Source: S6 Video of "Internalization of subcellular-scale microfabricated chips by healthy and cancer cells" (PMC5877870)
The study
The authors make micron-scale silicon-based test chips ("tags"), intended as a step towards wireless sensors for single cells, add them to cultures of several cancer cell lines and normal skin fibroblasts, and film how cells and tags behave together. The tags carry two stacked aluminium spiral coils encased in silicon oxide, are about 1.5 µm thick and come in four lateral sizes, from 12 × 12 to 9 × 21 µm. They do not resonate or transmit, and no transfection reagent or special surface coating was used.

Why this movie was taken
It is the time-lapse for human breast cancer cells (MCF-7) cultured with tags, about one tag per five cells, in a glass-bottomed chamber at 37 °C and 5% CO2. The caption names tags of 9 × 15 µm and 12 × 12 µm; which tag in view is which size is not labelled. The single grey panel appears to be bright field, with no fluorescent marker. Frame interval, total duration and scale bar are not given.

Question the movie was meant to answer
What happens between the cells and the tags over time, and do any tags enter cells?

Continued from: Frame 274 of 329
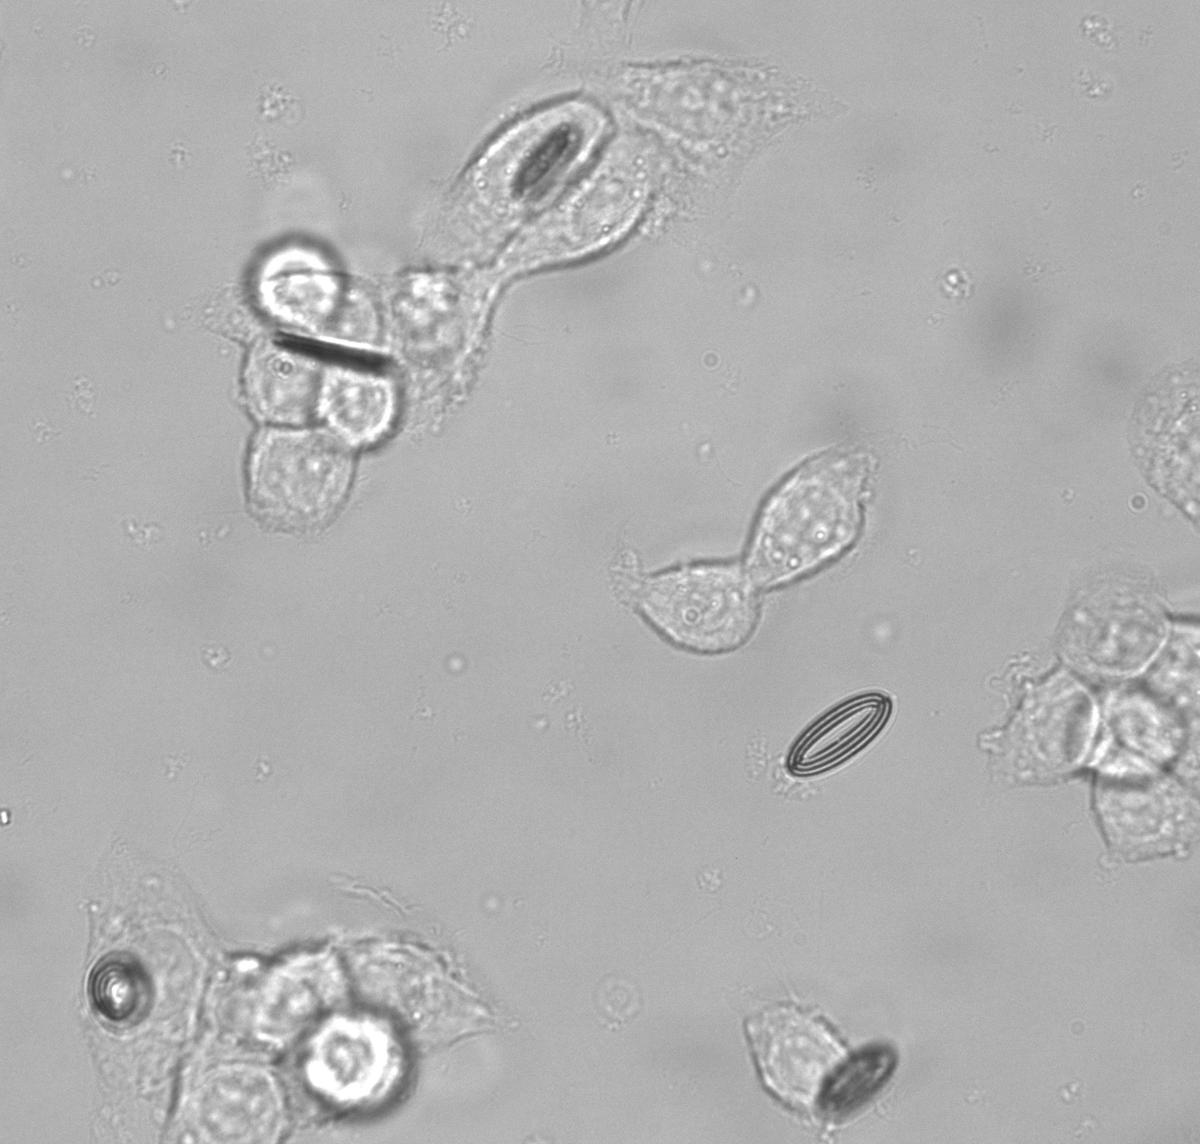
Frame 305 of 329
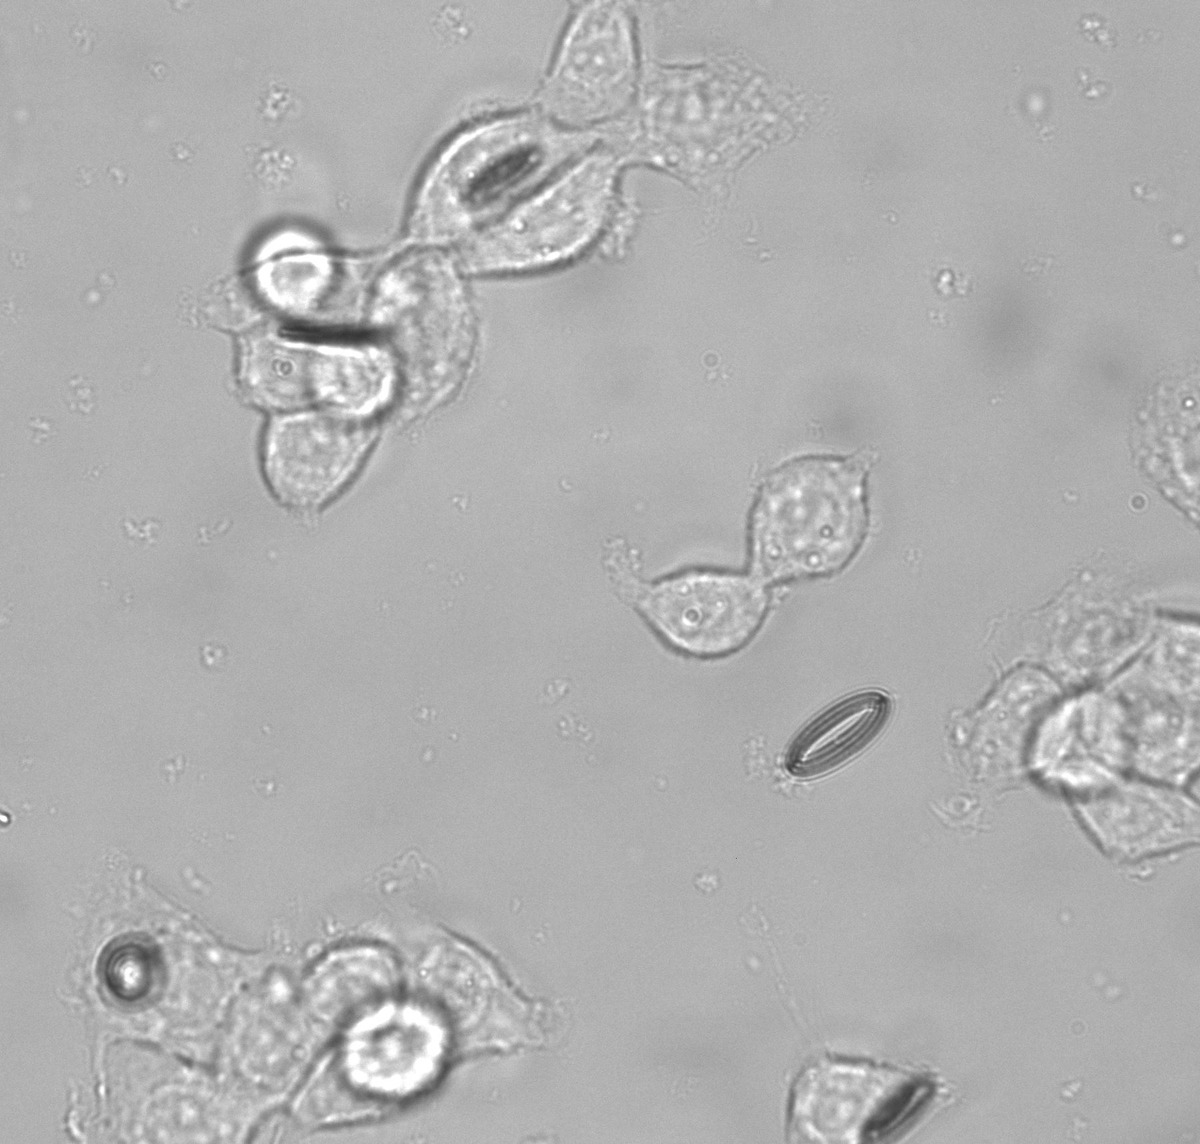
A migrating cell has joined the upper right group, and the group has rearranged its tension around it. The newcomer crawled in from the upper edge and wedged its narrow front into the junction between the tag-bearing cell and its right-hand neighbour. The partner then withdrew its far lamella, leaving fine retraction fibres that later shortened to ruffles. The tag-bearing cell rounded its outer margin and its tag tilted, staying inside and clear of the new contacts, which favours uptake or firm cortical coupling.

In the lower island, the tag-bearing cell changed from a tall sheet to a broad one. Lamella now extends well beyond the tag on its outer side, strengthening the case for uptake. The neighbouring bright round cell still has not cleaved. It has stayed round more than ten times longer than the left group's dividing cell did before its furrow, so ordinary mitosis is unlikely; arrest, weak adhesion or dying are better guesses.

The small lower-right cell drew its projecting tag against its flank and spread a tapered, ruffled margin around its upper end. This may be the start of enclosure, but similar overlaps have reversed before.

The left group's tag levelled, still between cells, while the lowest cell lost its broad foot. The untouched tag stayed still.

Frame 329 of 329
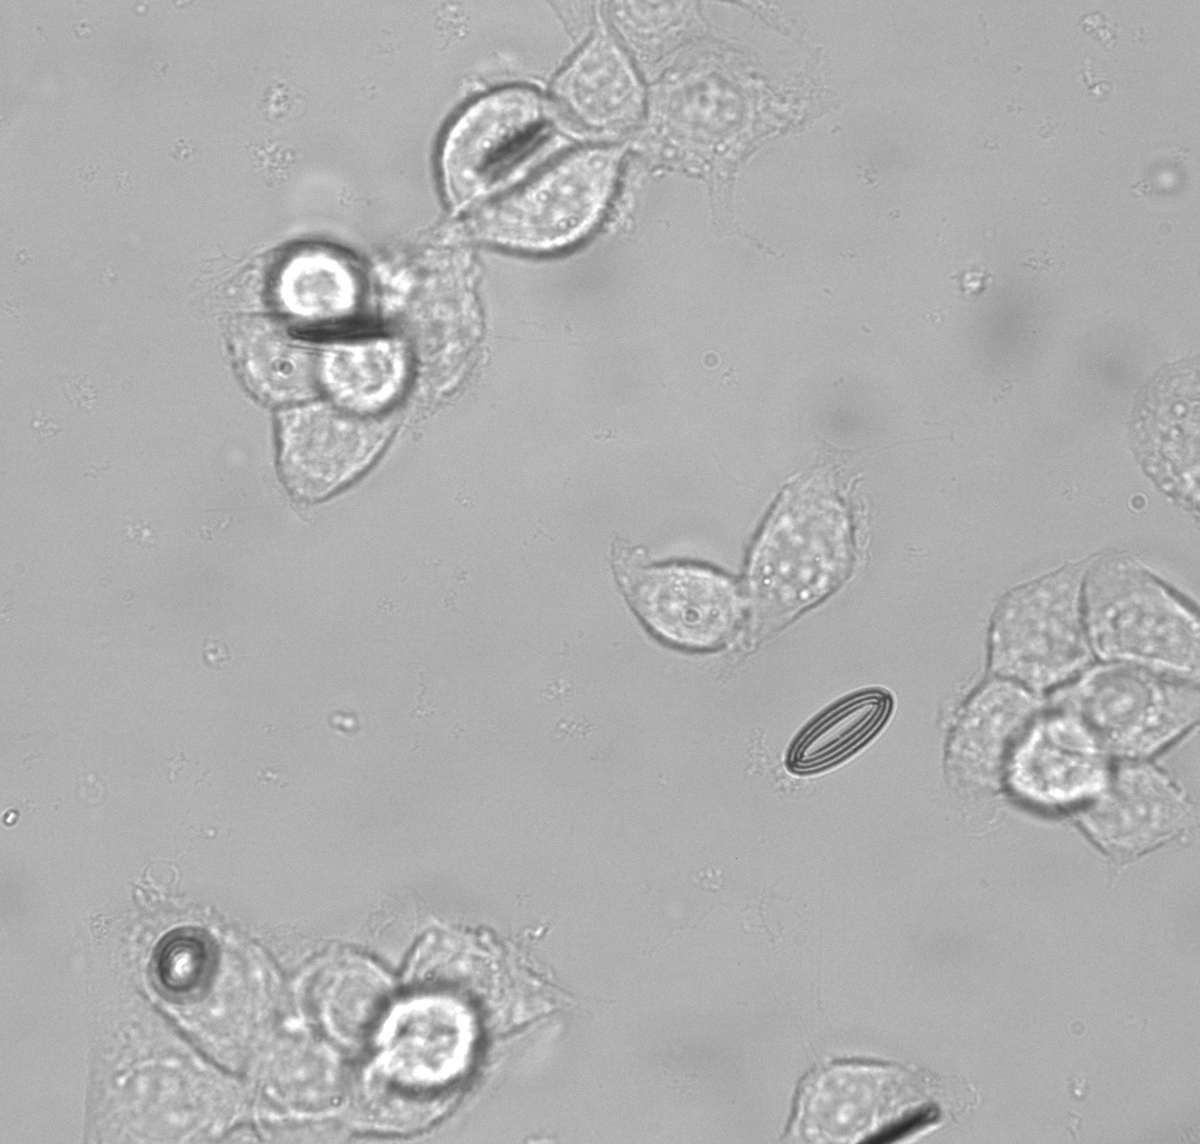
Cells round up and tighten their contacts as the film ends. In the upper right group, the tag-bearing cell retracts its lower end and domes up against a straighter border with its partner. Its tag rolls toward edge-on inside the outline, favouring uptake or firm cortical coupling. The taut edge running to the crawling cell that bridges to the left group disappears and their link narrows, suggesting tension between them has dropped. In the left group, the lower daughter below the tag rounds progressively and the round upper daughter moves down, so the tag is wedged beside both, 170 frames after their division, rather than clearly enclosed.

The lower island's broad sheet contracts into a narrower cell and draws its tag inward; margin and ruffles still lie outside the tag, making this the strongest candidate for uptake. The small lower-right cell's tag swings edge-on along its lower flank while lamella spreads past one end, but enclosure remains unproven. The right-edge cluster packs into straight-sided, epithelial-like contacts, probably cadherin-based.

The untouched tag slid less than a fifth of its length in the whole film and never turned, so tag movement depends on cells. Confirming uptake would require optical sections or electron microscopy.

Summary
MCF-7 cells adhere, crawl and pull on one another, and these forces also move the tags. At frame 1 many cells are round and two tags lie free. By frame 34 one tag has been passed from an upper clump to a lower-island cell, which keeps it within its outline through repeated spreading and contraction to frame 329. A small lower-right cell pulls in a free tag by frame 56 with a thin process, then swings it around its margin to the end, probably through surface receptors coupled to cortical actomyosin. The upper right rounded cell separates its tag from its partner's border by frame 84 and keeps it. In the four-cell left group, one cell rounds by frame 154 and divides by frame 160 without carrying off the neighbouring tag, which finishes wedged between cells. Adhesion failure repeatedly causes abrupt recoil (frames 74, 102, 109, 179, 274). A crawling cell links the upper right and left groups into a chain by frame 209, and the right-edge cluster packs into epithelial-like contacts by frame 329. The remaining free tag, never touched by a cell body, slides less than a fifth of its length and does not turn.

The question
The movie answers partly. It shows clearly that cells capture, hand over, turn and carry tags, while the untouched tag stays put (frames 1, 34, 84, 138, 329), and that the tag-bearing groups stay motile, with one division nearby. Uptake is likely in the lower-island cell: its tag stays beside the nucleus, usually behind the margin (84, 138, 329), though the two edges nearly coincide at 179. The upper right cell is a weaker candidate. The lower-right cell shows mainly external adhesion (84, 235, 329), and the left group's tag looks wedged between cells at 329. By proportions, the lower-island tag fits 12 × 12 µm and the upper right and lower-right tags 9 × 15 µm, the sizes the caption names; the wedged and untouched tags fit 9 × 21 µm. Bright field cannot separate inside from on top or beneath, and no membrane closure was seen, so entry is not proven.

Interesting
1. Possible cell-in-cell structures. A bright round cell sits within the lower island's outline, almost ringed by neighbours (179, 329), and it flattened once (138). MCF-7 cells do entosis, in which one cell invades another, but it is described for them in matrix-deprived conditions [PMC12524069], unlike these adherent cells. Low confidence: it may lie on top, be arrested or be dying. Test: mix cells with two membrane dyes, take confocal sections and inhibit ROCK.

2. Tags as rotation probes. The left group's tag turned one way, paused, then reversed while the outline hardly changed (95-138), which could report cortical or junctional flow. Moderately confident that cells turn it, unsure how. Test: image LifeAct and E-cadherin, then add blebbistatin.

3. Failed respreading after division. Both daughters can be followed from 160 to 329; one began to flatten (209) but rounded again, the other stayed round. In S8 Video, the daughters of a tag-free MCF-7 cell flattened within about 40 frames, though neither frame interval is known. The tag or crowding may block their access to glass, or light may be toxic. Low confidence, one division each. Test: time respreading with and without tags, and at lower light dose.

